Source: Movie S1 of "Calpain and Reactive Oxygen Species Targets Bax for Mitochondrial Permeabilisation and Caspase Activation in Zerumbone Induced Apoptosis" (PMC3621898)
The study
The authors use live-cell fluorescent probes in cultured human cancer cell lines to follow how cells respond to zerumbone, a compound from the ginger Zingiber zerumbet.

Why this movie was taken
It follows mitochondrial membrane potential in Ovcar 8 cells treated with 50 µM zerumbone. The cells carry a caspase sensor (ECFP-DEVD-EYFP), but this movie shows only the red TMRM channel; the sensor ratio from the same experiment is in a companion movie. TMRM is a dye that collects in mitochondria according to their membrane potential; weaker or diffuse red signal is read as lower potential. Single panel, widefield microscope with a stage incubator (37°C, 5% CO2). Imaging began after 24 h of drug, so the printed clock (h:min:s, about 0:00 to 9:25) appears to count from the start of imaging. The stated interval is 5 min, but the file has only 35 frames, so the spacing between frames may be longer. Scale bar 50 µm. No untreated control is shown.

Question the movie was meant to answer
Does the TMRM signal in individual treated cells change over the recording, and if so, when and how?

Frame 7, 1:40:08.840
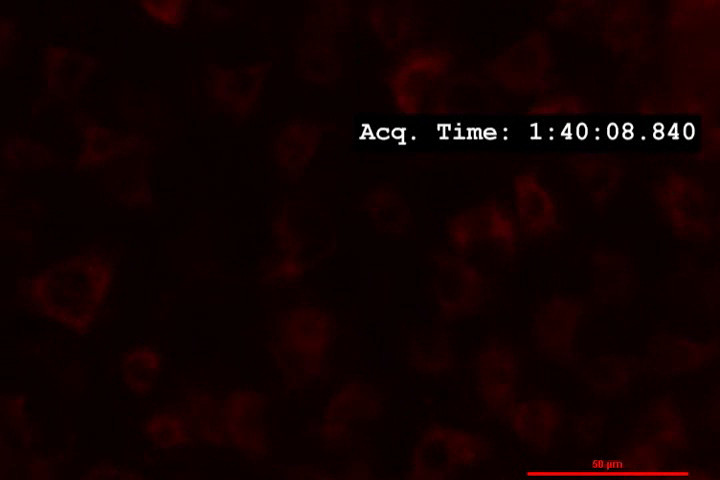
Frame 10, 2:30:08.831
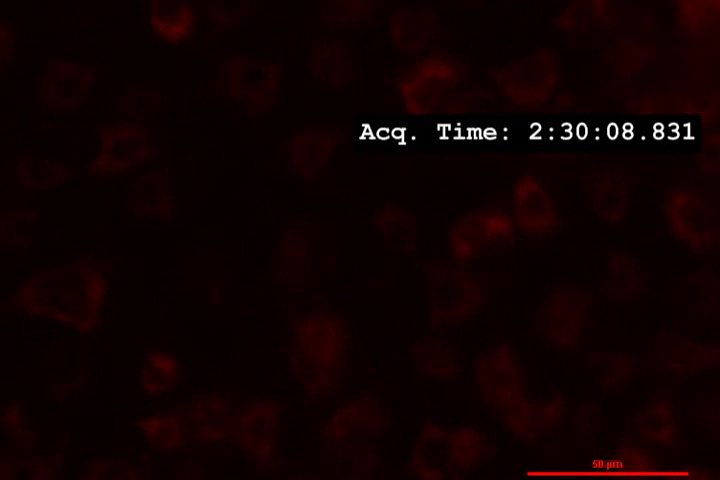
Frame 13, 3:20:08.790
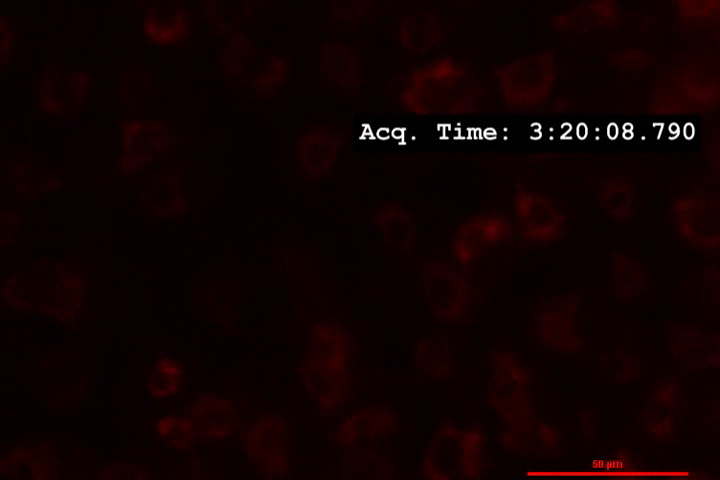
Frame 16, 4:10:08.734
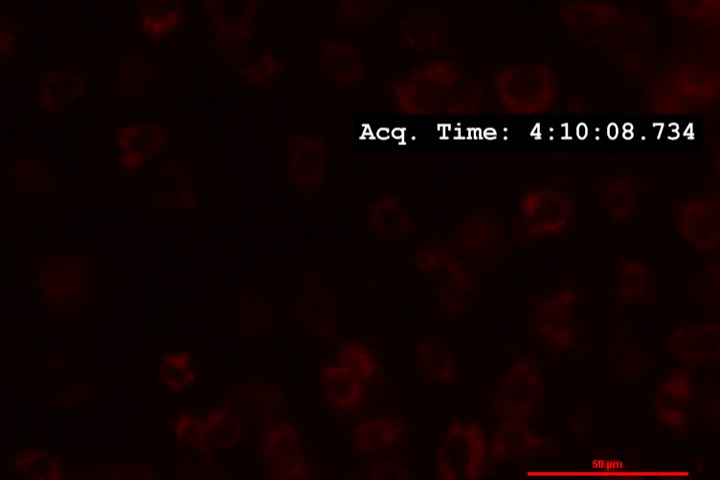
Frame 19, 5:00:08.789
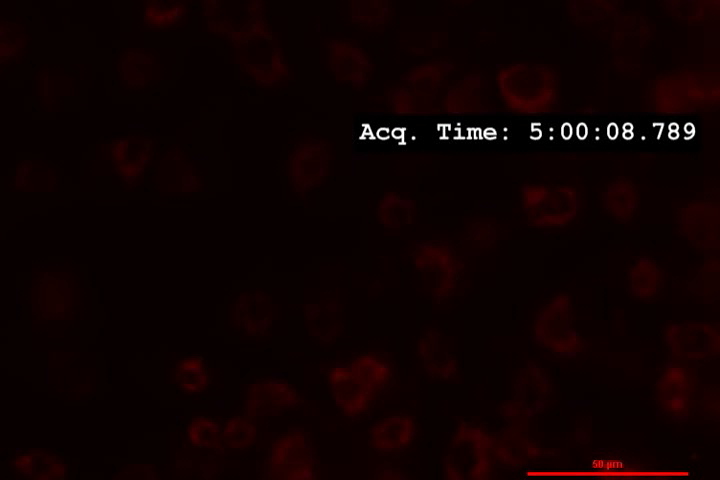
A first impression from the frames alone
A cell builds up TMRM for hours, then loses nearly all of it within one frame interval. Seen: this cell is moderate early, becomes one of the strongest rings in the field by 5:00 while the adjacent brightest cell fades, and is a faint haze at 5:15. Established: TMRM accumulation rises with membrane potential, and slowed ATP synthase or reduced proton leak can hyperpolarise mitochondria. Inference: the rise may be a pre-collapse hyperpolarised state, not simple health, so high TMRM could mark a cell nearing death. Compaction, more mitochondrial mass, plasma-membrane hyperpolarisation, efflux-pump inhibition, focus, or detachment at the end remain possible. No sensor is detectable in this cell, so its caspase state is unknown.

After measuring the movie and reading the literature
A shrinking cell brightens, then loses mitochondrial dye
One drug-treated cancer cell doubled in peak mitochondrial-dye brightness as its bright outline shrank, then lost about 60% of the dye within 15 minutes and about 95% within about an hour, but the movie cannot say whether its mitochondria were more strongly charged or just more tightly packed.

The tests that would settle the cause could not be run: there is no mitochondrial-mass or plasma-potential marker, no transmitted light and no untreated recording. One further test came out partly against my first reading, and I have narrowed it.

What is seen: one cell, followed without a swap, brightened for about two and a half hours and then lost its mitochondrial dye. Peak signal doubled while the bright area halved; total signal rose about 1.35-fold. At 5:15 it kept 34-40% as a structureless haze, and at 6:05 about 5%. 'Nearly all within one interval' overstates it. Other cells barely changed across that step, so focus or lamp changes are excluded. Two other hand-followed cells, G and M, also rose and then fell to haze.

What causes the rise is not settled. TMRM brightness depends on packing as well as potential. The target carries no usable caspase sensor, so I used seven sensor-bearing cells in the same field. Shrinkage of the bright area accompanied the TMRM peak in the target and in all seven, and sensor brightness rose in all seven. Within G's sensor outline, TMRM rose less than sensor, as compaction predicts, and caspase activity appeared in the frame where TMRM fell. But in fixed discs TMRM outpaced sensor in five of seven, G included. Crowding of mitochondria round the nucleus could do this; so could more dye or more potential. The disc measure is imperfect: it gave a false sensor rise in the sensor-less target. I put compaction and clustering at about 55%, true hyperpolarisation at about 20%.

The idea that high TMRM marks a cell nearing death finds no support, though it is not properly tested. Three of five risers lost their dye and two kept it to the end; two of three cells without a rise also lost it. These cells were hand-picked and few. The fall itself is probably depolarisation, but detachment of the target is not excluded.

The paper reports TMRM loss ahead of caspase activation and cites this movie, with no single-cell trace or rise in the passages read. Its Fig 4B, in MCF-7, visibly shows brighter TMRM in retracted cells at 6 h and near-total loss at 12 h. Hyperpolarisation linked to death is published for other agents. What remains new is a single-cell time course in Ovcar 8: a new case of a known kind, of modest interest.

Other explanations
1. True mitochondrial hyperpolarisation before collapse (about 20%). For: 1.35-fold whole-cell rise in the target; TMRM outpaces sensor in 5 of 7 disc measurements. Against: 0 of 7 with a mitochondrial-mass marker, G reverses by outline method. 2. More dye per surviving cell, through plasma-membrane potential, efflux-pump change, or dye freed by dying neighbours (about 15%). For: late survivors C and N brighten and stay bright. Against: L almost flat (1.21-fold); no direct test. 3. Focus or z-movement as sole cause of the rise (about 10%). Against: normalised edge gradient constant. 4. Detachment between 5:00 and 5:15 as main cause of the fall (about 20%). For: signal ends near zero, haze shifts. Against: haze stays close by for two to three frames, and G with the same haze remained as a condensed sensor-bright body; not excluded. 5. Dequenching (low): the 50 nM load and 10 nM bath stated for other lines is normally non-quenching and the rise lasts hours. Does a rise predict collapse? Hand-followed sensor cells: of 5 with at least 1.5-fold rise in mean, 3 lost TMRM (B gradually, G, M) and 2 kept it to 9:25 (C, N); of 3 without, 2 lost it (D, F gradually) and 1 kept it (L). 3 of 5 against 2 of 3: no sign of prediction, and too few, hand-picked cells to test it.

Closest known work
Nearest opened: PMC3621898 itself, same drug; Fig 4B already shows brighter then lost TMRM in MCF-7, as population snapshots; left as new is only the single-cell time course in Ovcar 8. PMC4457087 (opened): violacein raises rhodamine 123 in MRC-5 and HeLa, read as hyperpolarisation driving death, citing earlier hyperpolarisation papers (not opened); population flow cytometry, other drug. PMC3377761 (opened): TRAM-34 hyperpolarises melanoma mitochondria, Bax-dependent death follows with TRAIL; populations, other agent. PMC3103529 (passages opened): same group's OVCAR8 sensor plus TMRM assay, scoring loss only in passages seen. PMC11181300 (search result only): ER-stress apoptosis with hyperpolarisation. Shrinkage of apoptotic cells is textbook knowledge.

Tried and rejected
Identity swap with the neighbour under the clock: rejected. Global focus, lamp or display step at frame 20: rejected. My first claim that compaction accounts fully for the rise, based on G alone: narrowed, because 5 of 7 sensor cells rose more in TMRM than in sensor by fixed disc. Correlating TMRM with local sensor over 43 automatic tracks: discarded, since the sensor-less target scored 0.85. Rise as predictor from automatic tracks: 18 of 43 rose at least 1.5-fold in peak, but track ends are not reliable death times. Phase-correlation drift differed between regions, so cells were tracked singly.

